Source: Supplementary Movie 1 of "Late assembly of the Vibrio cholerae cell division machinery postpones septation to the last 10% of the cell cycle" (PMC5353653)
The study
The authors tag cell division proteins of the curved, rod-shaped bacterium Vibrio cholerae with fluorescent proteins and film live cells to learn where each protein is during the cell cycle.

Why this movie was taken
It accompanies the time-lapse analysis of FtsZ, the tubulin-like protein that forms the Z-ring. Strain N16961 makes FtsZ-RFPT (red fluorescent) from an arabinose promoter alongside untagged FtsZ. Cells grow on an agarose pad in minimal medium at 30 °C, with a generation time of about 80 min. There are three rows, probably three separate examples. In each row, left is the transmitted-light image, middle the fluorescence in grey, right apparently an overlay with fluorescence in red on blue. Plain green areas appear to be empty filler where a row has no image. Frame interval and scale are not given. The caption is only a number; that all three rows show FtsZ is inferred from the text.

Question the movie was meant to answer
Where is FtsZ in the cell, and how does its distribution change, between birth and division?

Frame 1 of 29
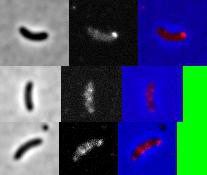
These are three curved Vibrio cholerae rods growing before any visible division; one frame cannot tell how far each is through its cycle. Each makes FtsZ-RFPT beside its own untagged FtsZ. FtsZ binds GTP and assembles into short filaments; in other bacteria, FtsA and ZipA tether these to the inner membrane, where they treadmill, gather into a ring and recruit the enzymes that build the septum. Where they can gather depends on inhibitors. SlmA binds the chromosomes and blocks assembly over them, while Min restrains polar assembly; V. cholerae min mutants do not bud minicells off their poles, presumably because nucleoid occlusion still protects the pole where the chromosome 1 origin is tethered (PMC8789113). The movie tests where FtsZ sits as the cell grows and when it commits to midcell.

No cell yet has a midcell FtsZ band or a constriction. The uppermost cell holds a compact FtsZ focus at one pole over a faint signal along the rest of its body; about a quarter of its tagged protein lies in that end tenth of the cell. This is probably the new pole, left by the last division, though its birth is not shown; a clump of fusion protein is also possible until the focus is seen to disperse. The other two cells have FtsZ spread along their length as weak patches, consistent with unassembled protein or short filaments, although their grain is partly camera noise.

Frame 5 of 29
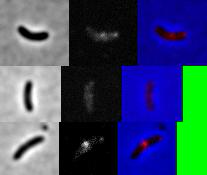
FtsZ in the lowest cell is gathering near midcell. Its scattered patches drew into a few clusters, then into a single focus present in the last two frames, while signal in the two halves thinned. This is probably short membrane-bound filaments bundling and capturing more FtsZ, perhaps as the separating chromosomes free midcell from SlmA. It may be an early Z-ring, but two frames do not show that it lasts, and the outline shows no constriction.

The uppermost cell is losing its polar concentration: the focus weakened early, and a patch has appeared near midcell, though it fades and returns while some FtsZ stays at the pole. Dispersal makes the inert clump suggested earlier less likely, and fits FtsZ leaving the pole to become available for midcell assembly, although the movie cannot trace individual molecules.

FtsZ in the middle cell remains spread out, with patches that come and go. Its dimming need not mean less protein, because the background darkens too. The cells have elongated by only 6 to 12 per cent, so FtsZ begins to relocate well before visible division.

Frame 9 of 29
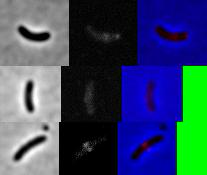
FtsZ in the lowest cell is not yet in a stable ring: its midcell focus loosened into a signal spread along the rod, then re-formed at about the same site. Midcell probably already favours assembly, but the first filament clusters fall apart and rebuild as subunits exchange with the rest of the cell. The newest cluster spans the cell's width as two adjoining patches, as a young ring seen from the side might, though pixel noise could split one cluster. A focus shift, suggested by the changing sharpness of the nearby particle, may explain part of the flicker.

The uppermost cell still keeps some FtsZ at its original pole, flickering, with the rest between there and midcell, so the transfer is incomplete. FtsZ in the middle cell stays diffuse; a brief spot at one pole did not last. All three rods lengthen slightly without constricting, so growth continues before any septum forms.

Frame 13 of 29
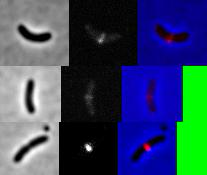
The lowest cell has committed to division: its FtsZ condensed within one frame from loose clusters into an intense band across midcell, and that band has stayed in place. Such a fast, lasting switch suggests cooperative assembly, with filaments bundling and capturing subunits faster than they lose them. Signal in both halves drops below detection, as expected if the ring draws in the free pool, although display scaling may exaggerate this. The outline then begins to pinch at the same site and the band becomes shorter across the cell, consistent with a Z-ring narrowing as septal wall synthesis, presumably by FtsI and FtsW, pushes the envelope inward.

The uppermost cell has now lost its polar focus, and its FtsZ gathers into a strengthening band near midcell, completing the shift that earlier was only partial. FtsZ in the middle cell forms a faint midcell band that weakens and returns at the same site, probably an unstable early ring. Neither cell is constricting yet.

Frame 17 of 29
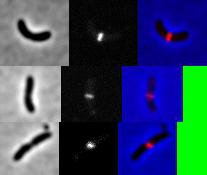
The lowest cell is closing its septum, and its Z-ring now seems to be starting to come apart. As the waist deepens, the FtsZ band shortens across the cell into a compact spot, as expected of a ring narrowing with the ingrowing wall. Then, in the newest frame, the spot dims and faint FtsZ signal returns in both halves. This is probably subunits leaving the ring before the daughters part, though one frame and display scaling make it provisional.

The other two cells have consolidated their rings. FtsZ in the uppermost cell tightens over several frames into a bright band across midcell while its signal elsewhere fades, consistent with recruitment from the shared pool. The middle cell's band now persists and sharpens, so the early ring I called unstable has stabilised. Their gradual assembly suggests that the lowest cell's abrupt switch is not the rule. Both rings clearly precede any obvious waist: the middle cell shows only slight narrowing. The uppermost cell instead starts to bend at its ring, the angle between its halves closing from about 130 to 116 degrees after holding nearly steady early in the record. Its own curvature, uneven early wall growth at the septum or friction with the pad could cause this; its outline narrows there only slightly, and the bend makes that hard to judge.

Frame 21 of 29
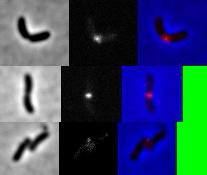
The lowest cell has divided, and its Z-ring began to come apart first: the FtsZ spot loosened while the halves were still aligned at a deep waist, and only then did the daughters slip abruptly sideways past each other. More than half of the ring's signal was still at the septum one frame before the slip, so disassembly starts before separation but is not finished by then. The jump probably releases growth-driven stress once hydrolases cut the last shared wall; E. coli daughters also slide past each other on agar, depending on contact with the surface (PMC2818839). Cytoplasmic closure itself is not visible. FtsZ stays loosely enriched around both new poles, with faint signal along the daughters, which strengthens the idea that the uppermost cell's initial polar focus was a remnant of its previous division.

The uppermost cell follows the same sequence. Its FtsZ band shrinks to a compact spot as a notch forms, and the bend at its ring closes further, to about a right angle; over the last two frames the spot weakens and signal rises in both halves, so disassembly has probably begun. The middle cell lags: its band shortens and brightens as its waist becomes clear, consistent with a contracting ring concentrating FtsZ.

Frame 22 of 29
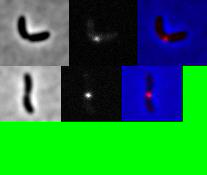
The uppermost cell is taking its Z-ring apart while its two halves are still joined. Its midcell FtsZ spot shrinks and dims again, while faint signal now traces both halves more clearly. Another step in the same direction strengthens the earlier reading of disassembly, although display scaling could exaggerate the rise. FtsZ subunits are probably leaving the ring faster than they rejoin it and spreading into both future daughters, with the last wall synthesis and splitting left to enzymes already at the septum. The halves go on folding toward each other at the notch, by a few more degrees, so whatever bends the cell keeps acting as the ring weakens.

The middle cell is still at the contracting stage: its FtsZ goes from a short band across the waist to a rounder, still intense spot, with little signal elsewhere. Its ring is therefore narrowing without clear net loss of FtsZ.

The lowest cell's record ends here, so whether its daughters keep FtsZ at their new poles cannot be followed.

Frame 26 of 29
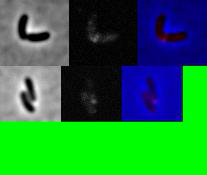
The middle cell has divided by the same sequence as the lowest: its FtsZ stayed in an intense midcell spot, then about half of it dispersed within one frame into both still-aligned halves, and the daughters slipped past each other in the next. A second case in which ring loss begins just before separation suggests that a complete ring is not needed for the final splitting, probably done by wall hydrolases. Because a clear spot remained one frame before the slip, the movie does not show that splitting can proceed without FtsZ.

Both daughters keep loose FtsZ near their new poles. It is clearest first in one daughter, then in the other; separated cells cannot exchange protein, so this probably reflects unstable local clusters, or focus and noise. The pattern again fits the uppermost cell's starting polar focus being inherited.

The uppermost cell's disassembly is not steady: its spot held and briefly brightened before loosening into a weak patch, with FtsZ now along both halves. Its halves have folded to about 80 degrees and the notch sharpens, but they have not slipped apart.

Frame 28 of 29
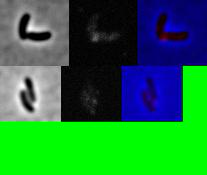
The uppermost cell stays in a late stage of division: its FtsZ has mostly left the ring, but a remnant still gathers and loosens at the septum. The patch at the notch tightens briefly into a spot, then spreads again, while faint signal persists along both halves. The leftover filaments are probably still exchanging subunits and re-clustering at a site that retains membrane anchors, although focus could contribute. The halves remain in contact at the same sharp kink, and the outline cannot show whether the last wall is already cut. FtsZ loss and visible separation are therefore not locked to a fixed short delay: the middle cell's daughters slipped one frame after their ring first dispersed, whereas this ring began weakening about eight frames ago.

The middle cell's daughters stay side by side, and neither builds a midcell band. Both have FtsZ near the new pole in one frame; in the newest, one daughter keeps a patch there while her sister's has gone diffuse. Polar enrichment after birth is therefore weak and, in at least one daughter, unstable, unlike the uppermost cell's distinct starting focus. Inheritance of such a focus remains plausible but is only partly supported, and the daughters lie so close that some signal may spill between them.

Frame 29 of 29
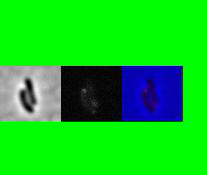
FtsZ in one of the middle cell's daughters has re-gathered at the pole made by the last division: a compact focus now sits at its new pole, where the signal was diffuse one frame ago. The sister keeps a looser patch at her own new pole, and the rest of both cells stays faint, with no midcell band. Filaments probably cluster there because membrane anchors left from the septum remain. Nucleoid occlusion may also be weak at this pole: in newborn V. cholerae the terminus of chromosome 1 lies at or near the new pole (PMC4177673), and in E. coli the terminus region is poor in SlmA-binding sites (PMC4726725). This resembles the uppermost cell's starting focus, so it restores some support for new-pole origin. However, it is the last frame, and the signal has flickered before, so persistence is untested.

The uppermost cell's record ends before its halves are seen to part.

Together, the three cells suggest a cycle: FtsZ is polar or diffuse early, gathers unstably near midcell, forms a ring that narrows with constriction, and begins to disperse before visible separation, leaving some at the new poles.

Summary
FtsZ assembles into filaments that gather at midcell as a ring and mark where the septum will be built. The frame interval is not given, so times are frame numbers; the cells' rate of lengthening, set against the stated 80 min generation time, suggests roughly 2 min per frame. At the start, the uppermost cell concentrated FtsZ-RFPT at one pole while the other two held it diffusely. By frame 9 the lowest cell had unstable midcell clusters, and the uppermost was shifting FtsZ from pole to midcell. The lowest cell condensed a lasting ring by frame 13; the other two consolidated theirs more gradually by frame 17. Each band then shortened into a spot as its cell constricted, consistent with a ring narrowing with the septum. FtsZ began to leave the spot before the halves visibly parted: roughly half remained one frame before the lowest cell (separated by frame 21) and the middle cell (by frame 26) slipped. The uppermost lost most of its ring, folding at the septum, with its halves still in contact when its record ended after frame 28. Separated daughters kept weak, flickering FtsZ near their new poles. Septal wall synthesis and splitting, presumably by other enzymes, were not labelled.

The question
The movie answers partly: clearly for midcell assembly through constriction, less so for birth. FtsZ is polar or diffuse early (frame 1), forms loose midcell clusters before visible constriction (frame 9), then a stable ring (frames 13 to 17). Each lasting ring precedes a clear waist by about three to six frames. The ring contracts to a spot (frame 21, middle cell) and partly disperses before separation, the rest loosening as the daughters part (frames 21 to 26). Weak new-pole enrichment follows (frames 26 and 29), which suggests the uppermost cell's starting focus was inherited. However, the cells start at 1.2 to 1.4 times half their last joined length, so they are probably already about a quarter to half way through the cycle. No daughter is followed from birth to its own ring, and only three cells are shown. The tagged protein is also extra to native FtsZ, and its level may matter.

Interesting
First, FtsZ started leaving the septum before separation by variable intervals: one to two frames in the middle and lowest cells, at least eight in the uppermost. Late division may therefore need only part of the ring. I am fairly confident that loss begins first, but not of its relation to cytoplasmic closure. Photobleaching a cytoplasmic fluorescent protein in one half, alongside FtsZ, would time closure.

Second, midcell clusters formed and dissolved before a ring lasted, and the lowest cell switched abruptly. This could be cooperative assembly crossing a threshold as chromosomes clear midcell. Confidence is moderate, because noise and focus contribute. Faster imaging with labelled chromosomes, with and without SlmA, would test it.

Third, the uppermost cell folded at its septum, from about 138 to 78 degrees, starting as its ring formed and before a clear waist, whereas the other cells' daughters slipped sideways. Uneven septal growth or wall splitting, cell curvature or adhesion to the pad could explain this; in E. coli the surface affects how daughters slide (PMC2818839). Confidence is low, with one folded cell. Comparing straight mutants lacking CrvA with wild type, on pads and in microfluidic channels, would separate these causes.

